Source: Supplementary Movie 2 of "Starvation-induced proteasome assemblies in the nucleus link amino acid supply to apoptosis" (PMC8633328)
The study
The authors deprive cultured mammalian cells of nutrients, follow the proteasome (the cell's main protein-degrading complex) by microscopy, and test how amino acid supply affects it and cell survival.

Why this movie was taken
It is the transmitted-light companion to a fluorescence movie of the same cells. The cells are IMR90, normal human fetal lung fibroblasts, stably expressing PSMB4-GFP (a tagged proteasome subunit). The GFP is not shown here: this is a single greyscale differential interference contrast (DIC) view, with no colour marker. Cells were rinsed and kept for 1 h 30 in HBSS, a salt solution with glucose as the only nutrient, before filming, and stayed in it. Imaged with a 63x oil lens. The printed clock runs from 0 to 04:07 (cut off on screen, apparently hours:minutes) over 82 frames, so about 3 min apart; the methods give 5 min, so the interval is uncertain. Whether the clock starts after the 1 h 30 is not stated. Scale bar 10 µm.

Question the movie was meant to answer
What do the cells look like during nutrient starvation, and does their morphology change over time?

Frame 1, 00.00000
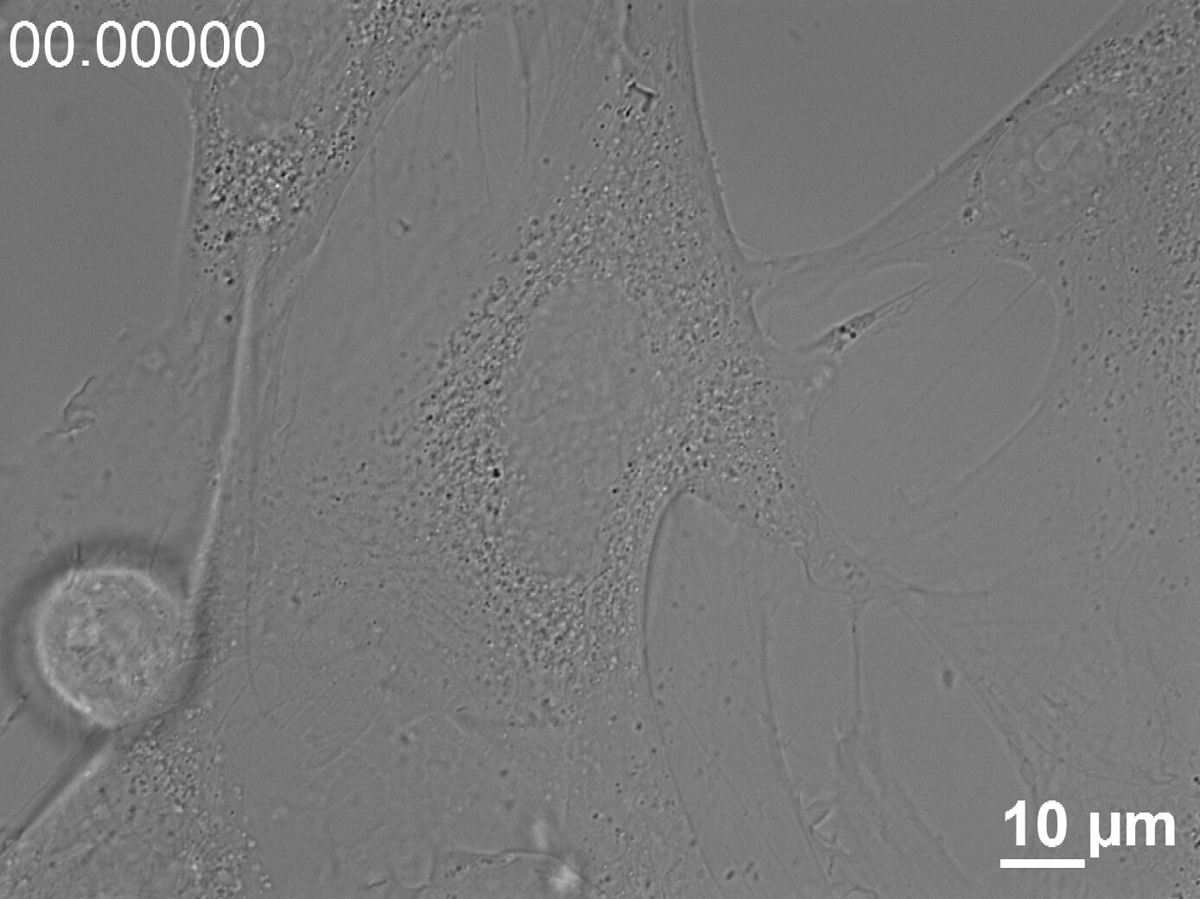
These are human lung fibroblasts, adherent cells that spread thin on the substrate, pull on it through actin stress fibres and focal adhesions, and crowd their organelles around the nucleus. In HBSS they have glucose but no amino acids. In other mammalian cells, amino acid loss lowers mTORC1 activity, slows protein synthesis and raises autophagy (PMC5444488), so that lysosomes and proteasomes recycle existing protein. The experiment asks how proteasomes respond and whether the cells survive. DIC shows only refractive-index gradients, so this view reports on cell shape, adhesion and organelles, not on PSMB4.

Already starved for at least 1 h 30, most cells remain well attached. The central fibroblast is broadly spread, its smooth oval nucleus, about 36 µm long, ringed by dense granules, probably mitochondria, lysosomes and other vesicles that DIC cannot tell apart. Its concave edges between anchored extensions, and the fine straight fibres in neighbouring thin cytoplasm, indicate that the cells are still under tension. None of the spread cells shows blebbing or a shrunken nucleus.

One cell is different: its body is a sphere roughly 18 µm across. The thick processes beside it belong to another cell, for in the companion fluorescence movie they form a spindle-shaped, PSMB4-GFP-positive interphase fibroblast lying against it, while the sphere carries almost no GFP. The sphere may have rounded for mitosis, or be losing adhesion under stress; no chromosomes are resolved.

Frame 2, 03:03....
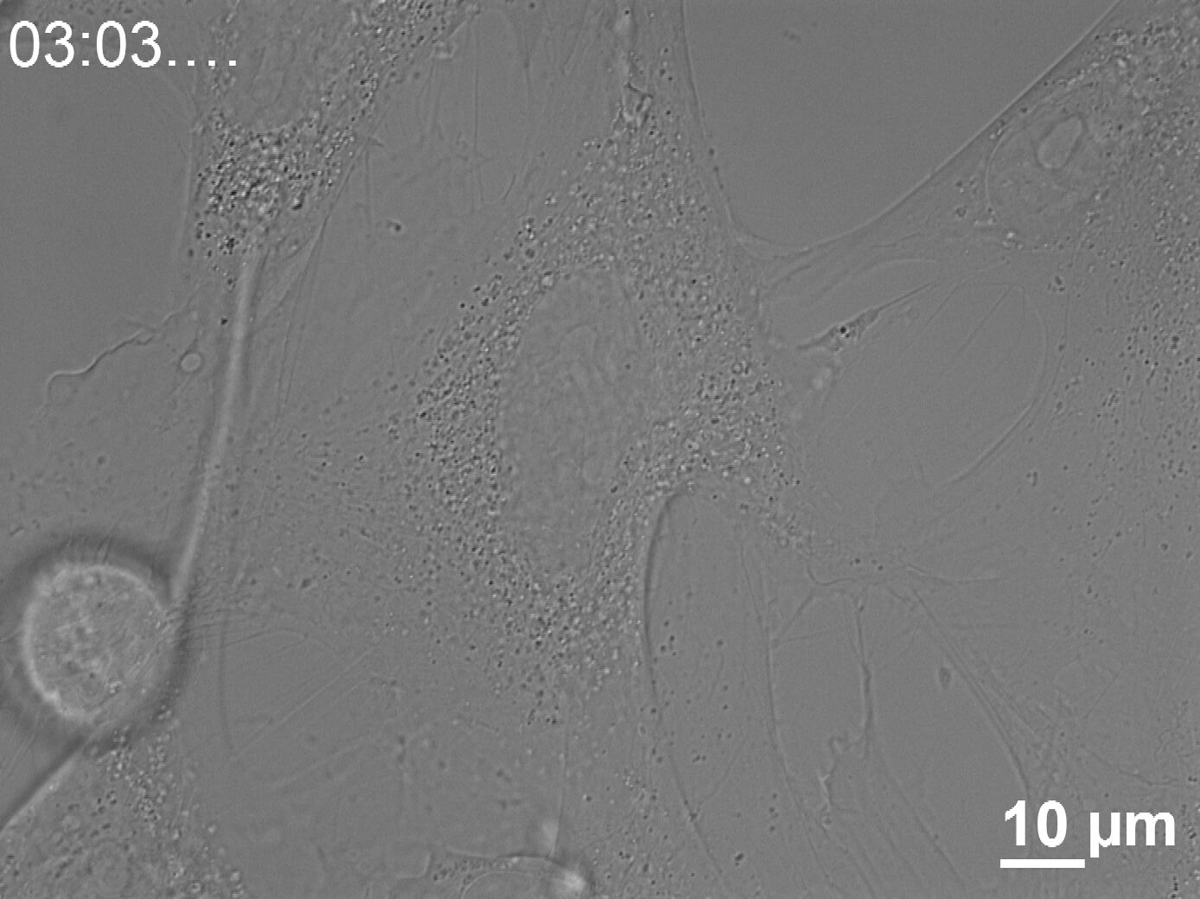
The fibroblasts hold their shape over this first three-minute step, which is too short to test endurance of starvation. The clock exceeds the movie's 04:07 end later on, so at this stage it reads minutes and seconds. The central cell is still spread, with an intact oval nucleus, and its concave edge still arches between the same anchored extensions, so adhesion and actomyosin tension persist. Glucose probably still supplies ATP, while protein recycling may help supply amino acids, though DIC shows neither.

The cells are not frozen: a thin lamella near the rounded cell has reshaped its wavy margin within these minutes, as expected of fast actin turnover. The perinuclear granules look rounder and more separate, which a slight focus change can explain.

The rounded cell has shifted only a micron or two and stays smooth and nearly spherical. Fine straight fibres fan out from its flank onto the substrate; they look like retraction fibres, which tether a cell that rounded up from a spread state. Mitosis and loss of adhesion both remain possible.

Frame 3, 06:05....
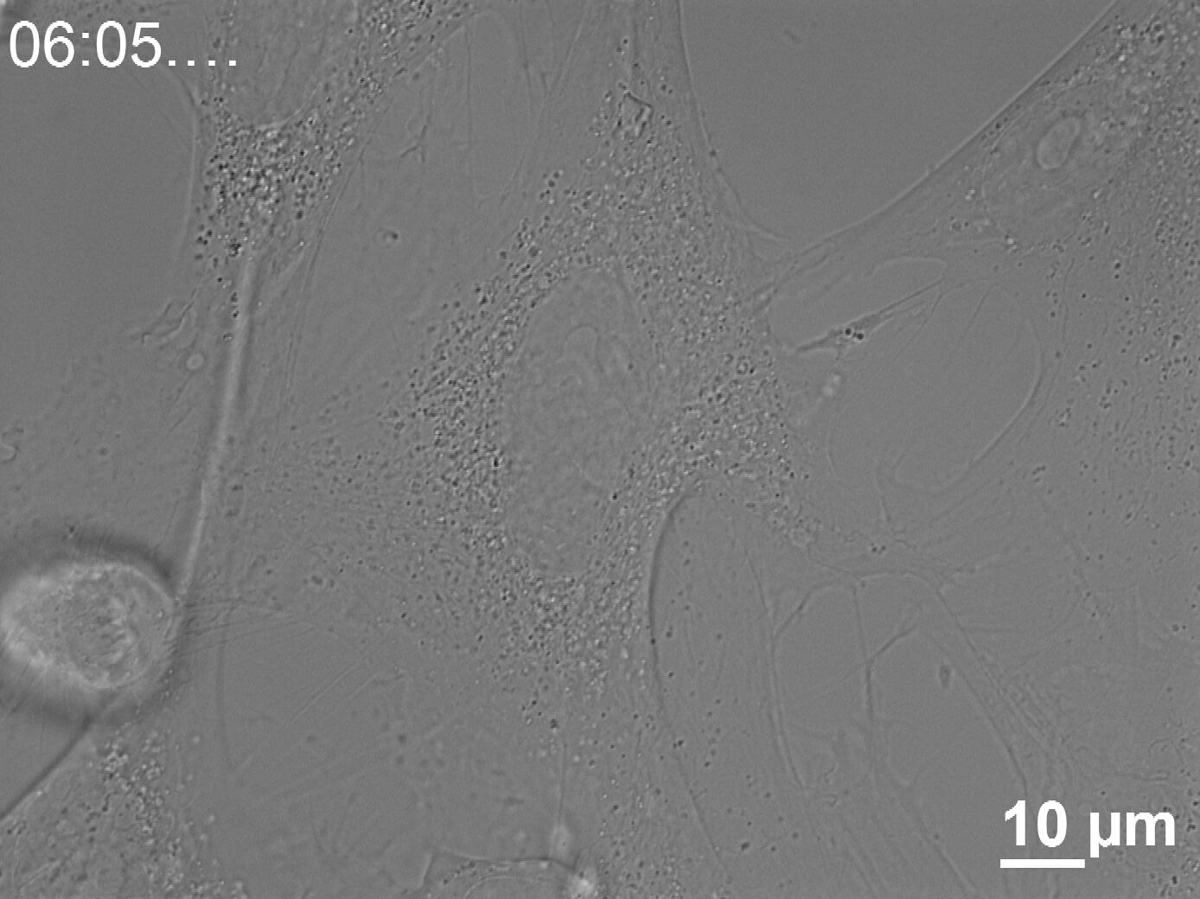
The rounded cell is changing shape within minutes and is probably entering anaphase, which favours mitosis over loss of adhesion.

The nearly spherical body, about 18 µm across, is now oval, at least 21 µm long and narrower across. A rough band of short, ragged structures lies across its long axis, perhaps separating chromosome arms. The fine fibres on its flank persist, as expected of the retraction fibres that tether rounded mitotic cells. In anaphase, spindle elongation and cortical relaxation at the poles could stretch it this way. A one-sided cortical contraction remains possible; a furrow or two daughters would settle it.

The spread fibroblasts keep their nuclei and anchored outlines, while their thin margins ruffle and refold, consistent with fast actin turnover.

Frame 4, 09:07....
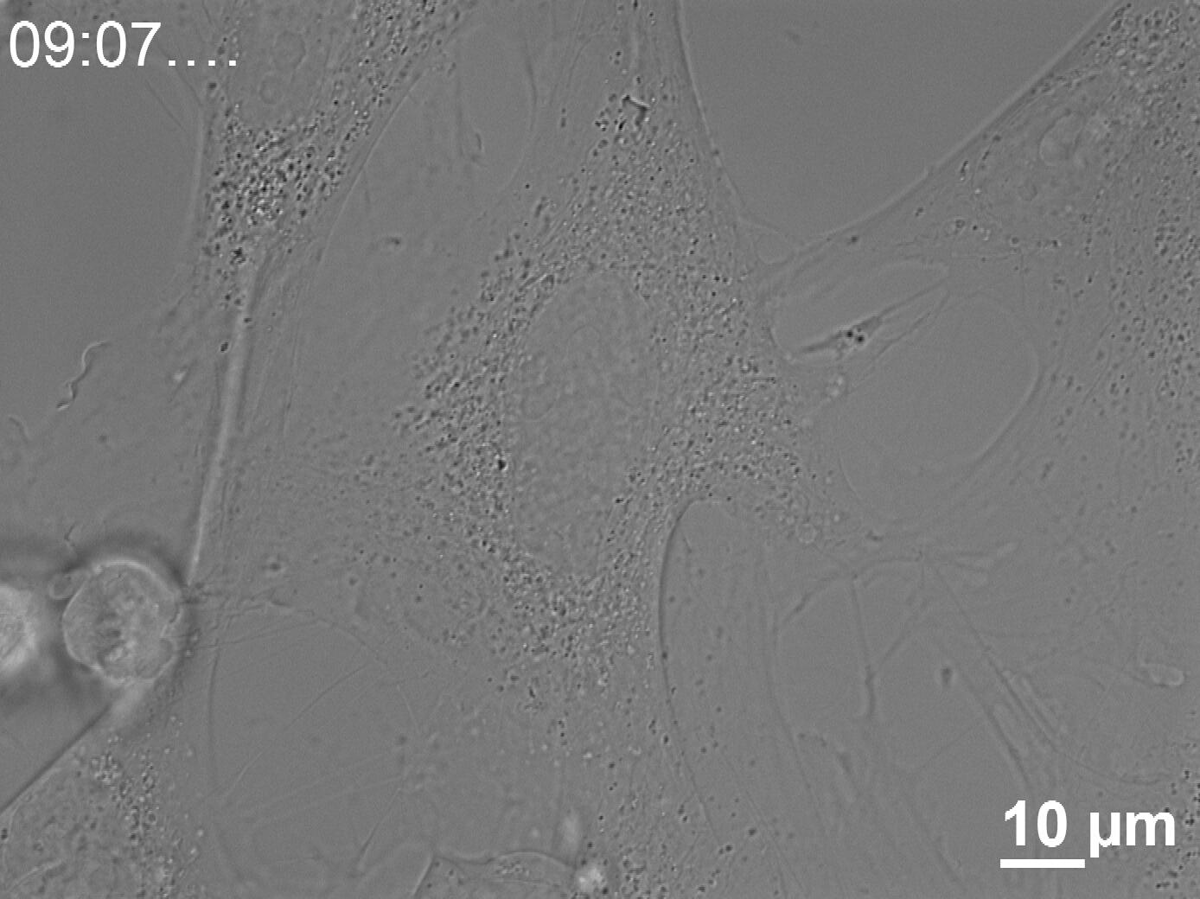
The rounded cell is dividing, which answers the question left open at 06:05: it was in anaphase and is now well into cytokinesis. In about three minutes the single oval body has been replaced by a round daughter about 14 µm across and, beside it, a second bright body partly outside the field, probably its sister. Two such spheres would nearly equal the volume of the original 18 µm one. An actomyosin ring probably drove this fast furrowing; the junction is out of focus, so a remaining bridge or completed abscission cannot be judged. The ragged band persists inside the visible daughter, across the division axis, as expected of segregated chromosomes, and a small bleb near the sister suggests transient cortical pressure.

Anaphase normally requires proteasomal destruction of securin and cyclin B, so some proteasome activity probably persists under amino acid deprivation, although DIC does not report it. Fine retraction fibres still tether the daughter, and the neighbouring fibroblasts stay spread.

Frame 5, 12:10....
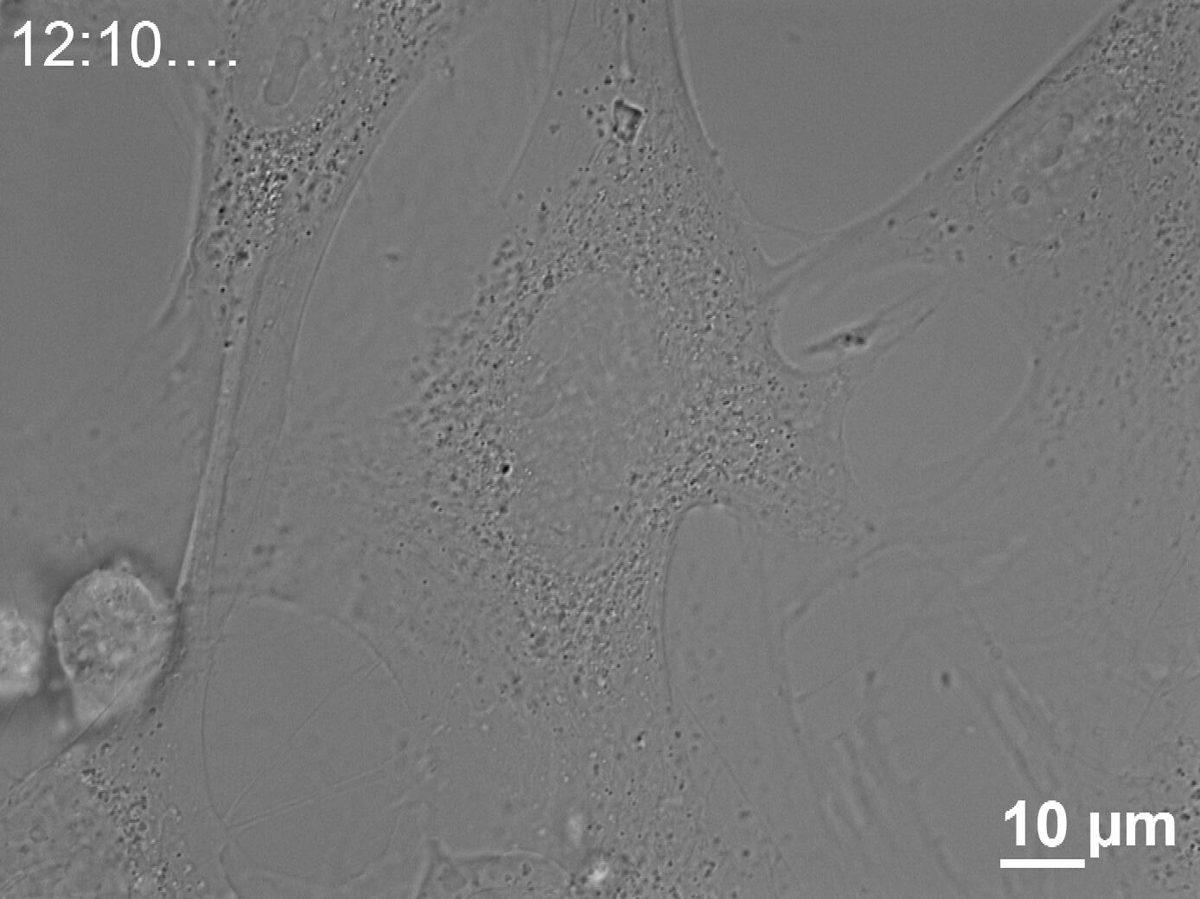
The visible daughter has probably passed from cytokinesis into early respreading. Within about three minutes it has gone from a near-sphere to a pear shape, still about 14 µm wide but now about 18 µm long, tapering toward the substrate attachment beside its neighbour. In other dividing cells, adhesions and retraction fibres kept through mitosis guide daughters back to the substrate while cortical tension falls; that is probably happening here, although a change of focal plane may exaggerate the taper.

The ragged chromosome band is no longer distinct among the granular cytoplasm. This fits telophase decondensation, but tilting or defocus could also hide it, and no new nuclear envelope is visible. The bleb near the sister has gone, supporting its reading as a transient release of cortical pressure. The sister stays close by, and no midbody bridge is resolved, so abscission remains undecided.

The spread fibroblasts keep their nuclei and anchored outlines, showing no visible starvation damage over these minutes.

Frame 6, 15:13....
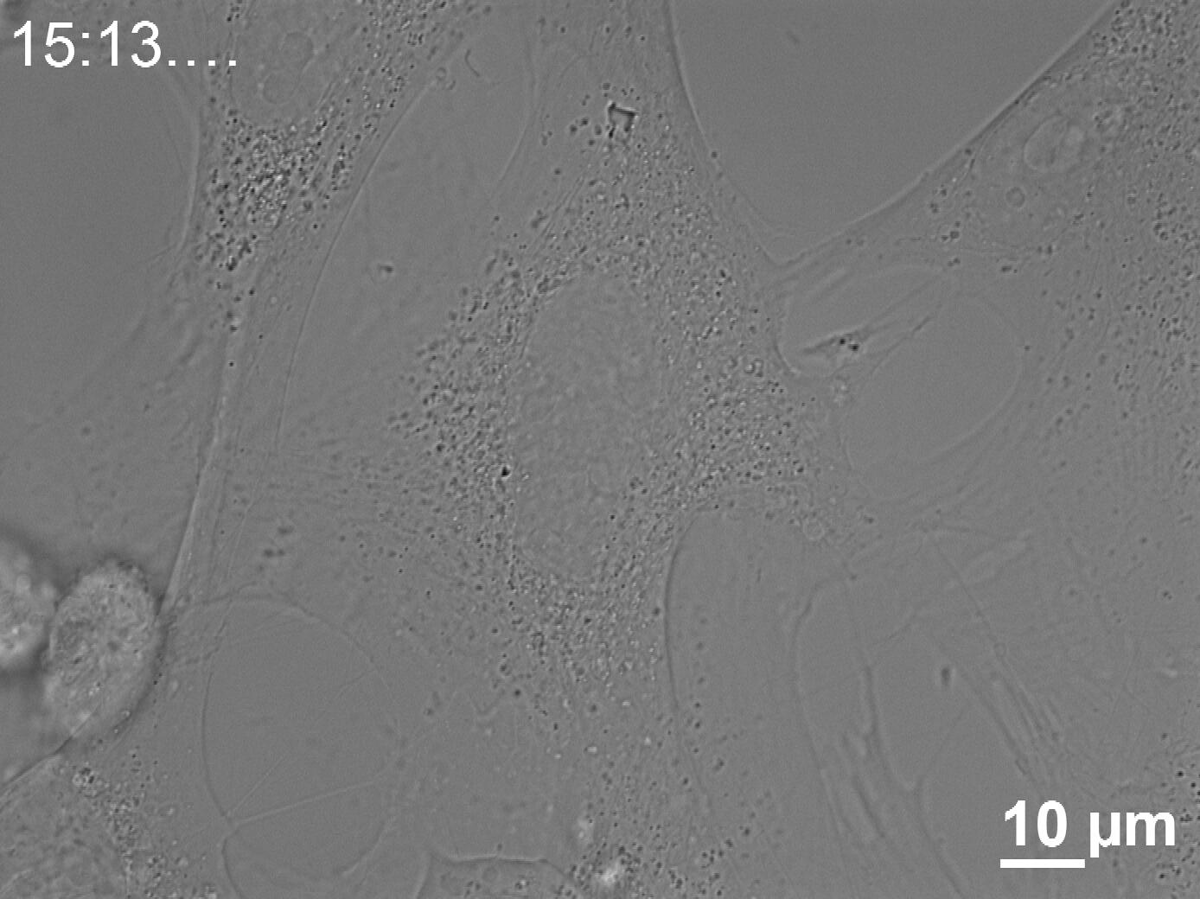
The daughters are still settling after division, and the visible one is probably continuing to respread, though slowly. Its narrow attached end has filled out, turning the pear into an oval about 14 µm wide and 20 µm long, as expected if cortical tension is falling and cytoplasm is flowing toward the adhesions. It has no flat lamella yet, so respreading is at most beginning, and tilting remains possible.

The sister has shifted several microns and now abuts it, closing the gap seen at 12:10. A shortening intercellular bridge or the pull of each cell's retraction fibres could do this, but no bridge is resolved and abscission stays undecided. Small knobs on the sister's edge are probably blebs, common while the cortex is being remodelled. Neither daughter shows a distinct nucleus.

The spread fibroblasts remain anchored, while thin lamellae beyond the central cell refold. Their sharper nucleoli and fibres probably reflect a small focus shift rather than a starvation response.

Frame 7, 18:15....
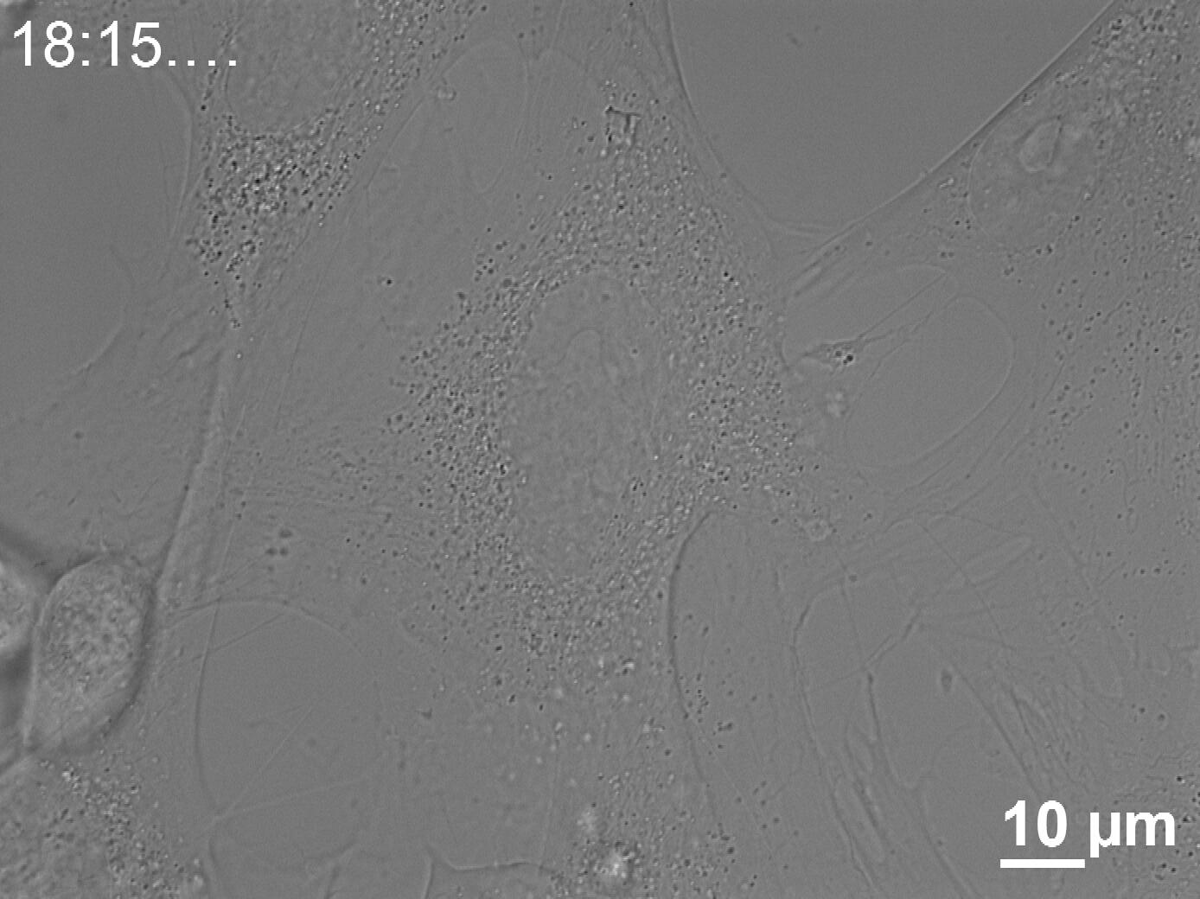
The visible daughter is still elongating, which strengthens the reading of early respreading. In three minutes it has gone from about 20 to 23 µm long with its width little changed, and its far end now tapers to a point at the margin of the spindle-shaped fibroblast it lies against. Adhesions there, to the substrate or to that cell, probably anchor it while cortical tension falls. Its margin is smoother, with the small knobs on its free end gone, as expected if the cortex is quieting after cytokinesis. It is still thick and has no flat lamella.

The sister has drawn back slightly, opening a narrow gap along part of the contact, so the closure at 15:13 was not a steady pulling together. Abscission remains undecided. The daughter's cytoplasm is evenly granular, with no distinct nucleus.

The spread fibroblasts keep their nuclei and perinuclear organelles, while their thin margins continue to reshape. The clearer fold-like feature in the central nucleus may only be a focus shift, and no cell shows starvation damage.

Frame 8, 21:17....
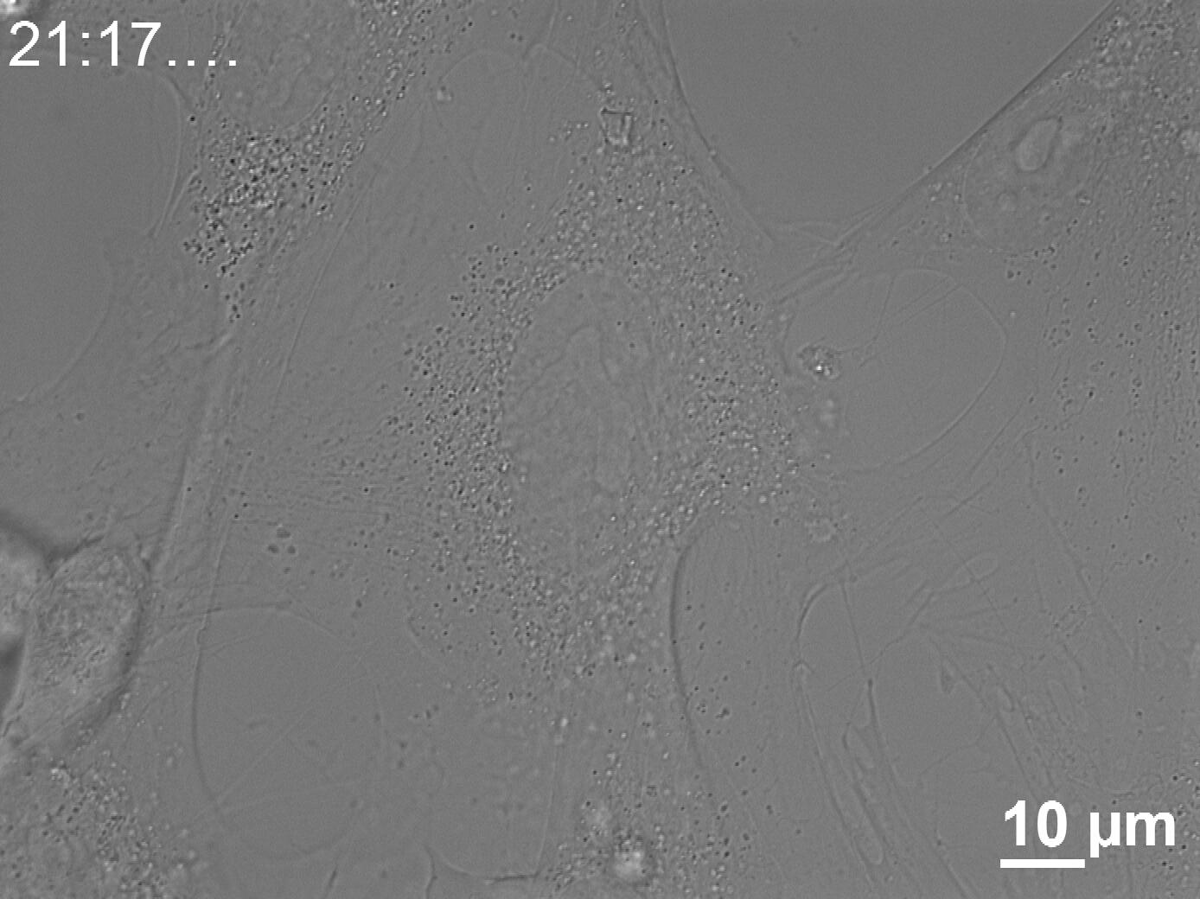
The visible daughter is now flattening as well as elongating, the clearest sign so far that it is respreading. Its thick, shaded rim has softened, so it is probably thinner. It is about 2–3 µm longer, and its tapered end has broadened into a low, fibrous base on the substrate. Its free top has become angular, with small spikes. Adhesions are probably maturing while actin protrusion takes over from the rounded mitotic cortex, although a focus shift may account for some of the lost contrast. The sister remains bright and thick beside it, so the pair may be respreading unevenly. No bridge or new nuclear outline is resolved.

Between the central fibroblast and its neighbour to the right, a small granular knob on thin strands has changed from angular to round and shifted slightly toward the central cell, as if one strand had slackened or released. The spread fibroblasts keep their nuclei and tensed edges, with no starvation damage visible.

